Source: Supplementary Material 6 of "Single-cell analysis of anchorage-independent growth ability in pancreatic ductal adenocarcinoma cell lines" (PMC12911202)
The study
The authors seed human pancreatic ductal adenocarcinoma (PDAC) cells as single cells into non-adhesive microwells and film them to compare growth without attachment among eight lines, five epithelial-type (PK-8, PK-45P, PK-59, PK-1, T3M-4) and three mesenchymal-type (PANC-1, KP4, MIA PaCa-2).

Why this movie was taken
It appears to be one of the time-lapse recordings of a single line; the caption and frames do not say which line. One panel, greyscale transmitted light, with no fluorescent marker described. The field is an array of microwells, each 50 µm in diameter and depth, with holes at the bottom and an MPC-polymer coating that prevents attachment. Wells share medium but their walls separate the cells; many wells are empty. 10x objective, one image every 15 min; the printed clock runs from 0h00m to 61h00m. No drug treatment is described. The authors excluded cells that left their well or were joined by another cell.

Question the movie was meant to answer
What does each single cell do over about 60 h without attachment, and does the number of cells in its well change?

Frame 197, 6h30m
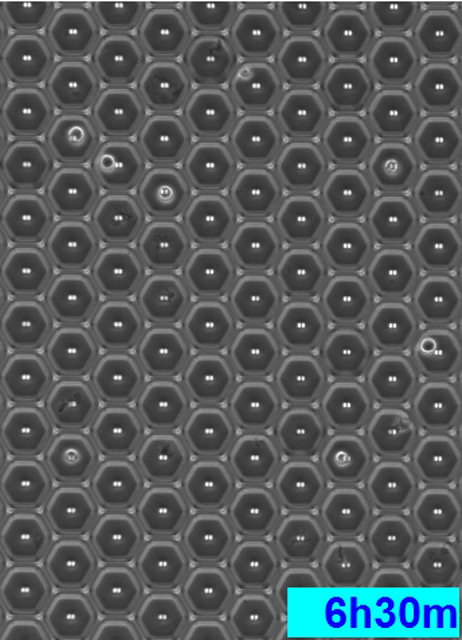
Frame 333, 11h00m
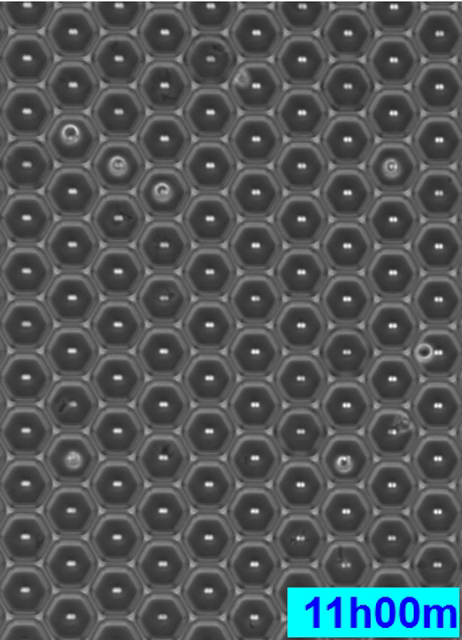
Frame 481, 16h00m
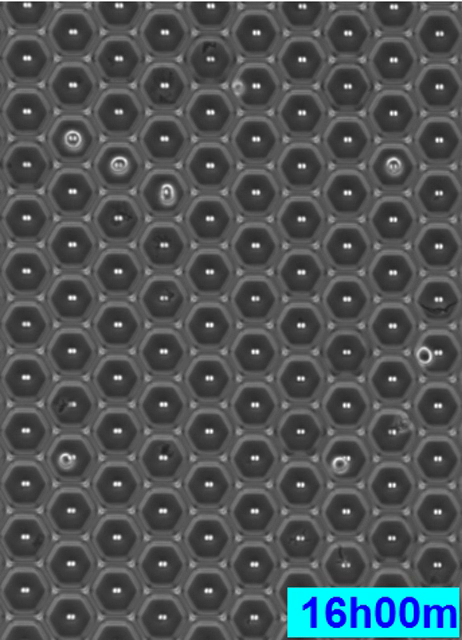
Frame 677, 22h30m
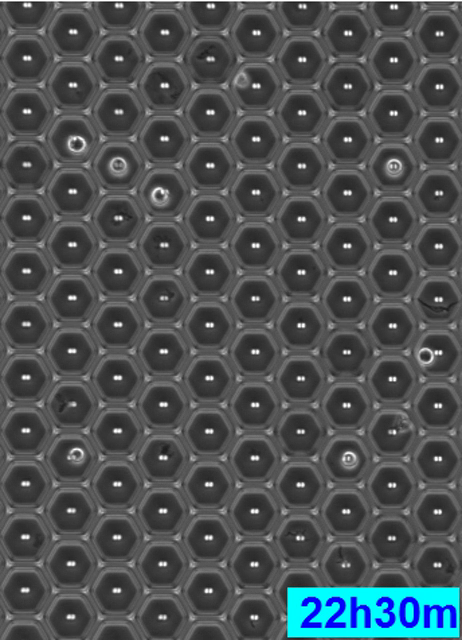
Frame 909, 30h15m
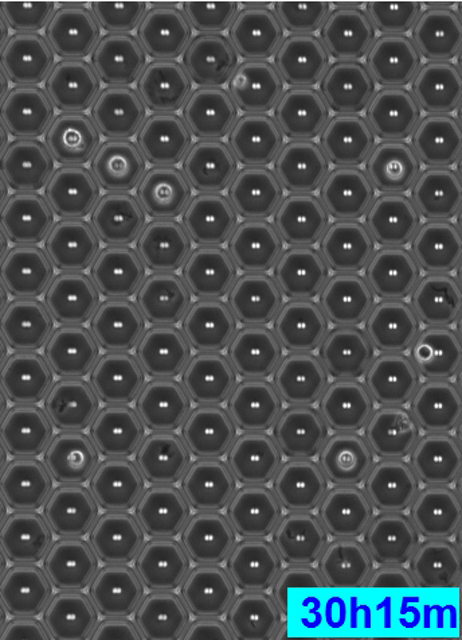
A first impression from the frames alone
Three detached cells become two-lobed and then return to single bodies. Notes 3 and 4 record matched lobes between 14h00m and 16h00m, lasting two, five and three images; the 15h45m frame shows the third cell plainly two-lobed, and by 17h15m it is one rounded body. Each cell then keeps about its earlier width. It is known that cytokinesis can stall at a late stage in detached non-transformed cells. My inference is that mitosis starts here but abscission fails, so an assay of cell number per well would score these cells as non-dividing although they may have become binucleate. The brief two-lobed stage, down to two images in one cell, is striking.

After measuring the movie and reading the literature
Floating cancer cells pinch in two, then reverse
Three of seven pancreatic cancer cells floating in separate tiny wells each pinched into two lobes for about half an hour to just over an hour and then looked like one round body again, so a count made only at the end can miss such an attempt.

The test that would decide this, a nuclear and membrane label, does not exist in these films, so the cause is untested. What can be seen is clear.

In 3 of 7 wells a single floating cell pinches into two matched lobes between 14.0 and 15.75 h and then returns to one outline. The lobed stage lasts two, five and three images. The field does not drift, and the lobes turn from image to image. In the two cells where the ring fit worked, lobes are smaller than the parent and its radius is recovered. Diameter falls 3 to 6% across the event, as in unlobed controls (-2, 0 and -6%); one daughter hiding the other would be about 21% narrower.

The first reader missed two points. Apparent volume later rises 1.7 to 1.9-fold, against 1.1 to 1.6-fold in controls. And cell 2 becomes two-lobed again from about 58 h, so only 2 of 3 stay single to the end.

In other movies, 4 of 4 separated pairs in MOESM2 and MOESM3 stay double. In MOESM9, 1 of 5 wells holds two round bodies from about 36.6 to 49.25 h, then one elongated body at 49.52 h and one round body to the end. Its radius was at first between those of daughter and parent.

I favour furrow regression after an unfinished division, at about 55%. The serious rival, at about 35%, is two daughters pressed into one outline. Size cannot separate them, and an earlier paper warns that suspended daughters do this. Three things keep it alive: cell 2's second lobing, a MOESM5 well that alternates between lobed and rounder, and two MOESM8 groups that become compact late. 'Mitosis', 'failed abscission' and 'binucleate' remain inferences.

The paper does not report the event. Its Fig. 1 T3M-4 panel matches this field: cell 2 is arrowed as two cells at 60 h, with nothing said of its lobed stage at 14 h, and cells 1 and 3 have no arrow. Table S1 counts cells after 60 h, so a reversal would count as one cell.

Unfinished division in detached cells is well known. In the nearest paper opened, detached fibroblasts stay two-lobed for a day, and regression is seen mainly on re-attachment. What is left as new is small: a rapid return to one body in three cells of one carcinoma line that were never re-attached, and one later case elsewhere. Labelled nuclei and membranes imaged every 2 to 5 min would settle it.

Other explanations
1. Two finished daughters press together and look like one body. About 35%. For: this line (T3M-4) is classed as epithelial; PMC3741384 warns that unseparated daughters in other lines rapidly make close contact and look like one elongated body; cell 2 re-lobes at 58 h; the MOESM5 well alternates; two MOESM8 groups compact; volume is conserved either way. Against: no visible septum or re-lobing to the end in 2 of 3 cells, at 10x, which is weak evidence.
2. Shape change without mitosis (large bleb, squeezing at the wall). About 8%. For: no chromosomes seen; the lobed cells often touch the wall. Against: near-equal lobes, one episode per cell before 56 h in 3 of 3.
3. Pair standing on end. About 2%. Against: size does not fall to daughter size and the body moves for hours without showing two lobes.
4. Imaging artefact. Under 1%.
The clustering of three events within 1.75 h is too few to interpret.

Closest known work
Nearest: PMC6702736 (opened, passages). Detached BJ and SV40LT fibroblasts furrow but do not finish; they stay two-lobed for 25 h, septin holding the bridge; a minority regress, seen mainly with re-attachment; active HRas lets detached cells divide. Same: unfinished division without adhesion. Left as new: apparent return to one body within about 0.5-2 h while still detached, in 3 cells of one carcinoma line, and 1 later case in another movie.
PMC3741384 (opened, passages): cytokinesis-blocked lobed cells in suspension; some lose the constriction and become binucleate on re-attachment; warns of daughters pressing together; cites Ben-Ze'ev and Raz 1981 on multinucleation in suspended cells (not opened).
PMC12191188 (opened, passages): stem cells mostly complete division in suspension, a minority binucleate.
PMC12724465 (opened, passages): failed cytokinesis and daughter merging in Panc1 ALK4-knockout cells in standard, largely attached, cultures.
PMC5058720, PMC5823655, PMC5735089: abstract openings only.

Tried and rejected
Aspect-ratio detection: cells near the well-bottom spots gave false elongation and real lobes were missed, so lobes were scored by eye on contact sheets. Two-ring fit: fails for cell 3. Growth as proof of binucleation: rejected, controls grow up to x1.58. Automatic well finding in MOESM8: mostly wall junctions, four usable wells. Several wells of the other movies were sampled about every 30 min, so one-image events could be missed. A MOESM3 well was briefly oval around 22-32 h and rounded up without clear lobes; not counted as a reversal.

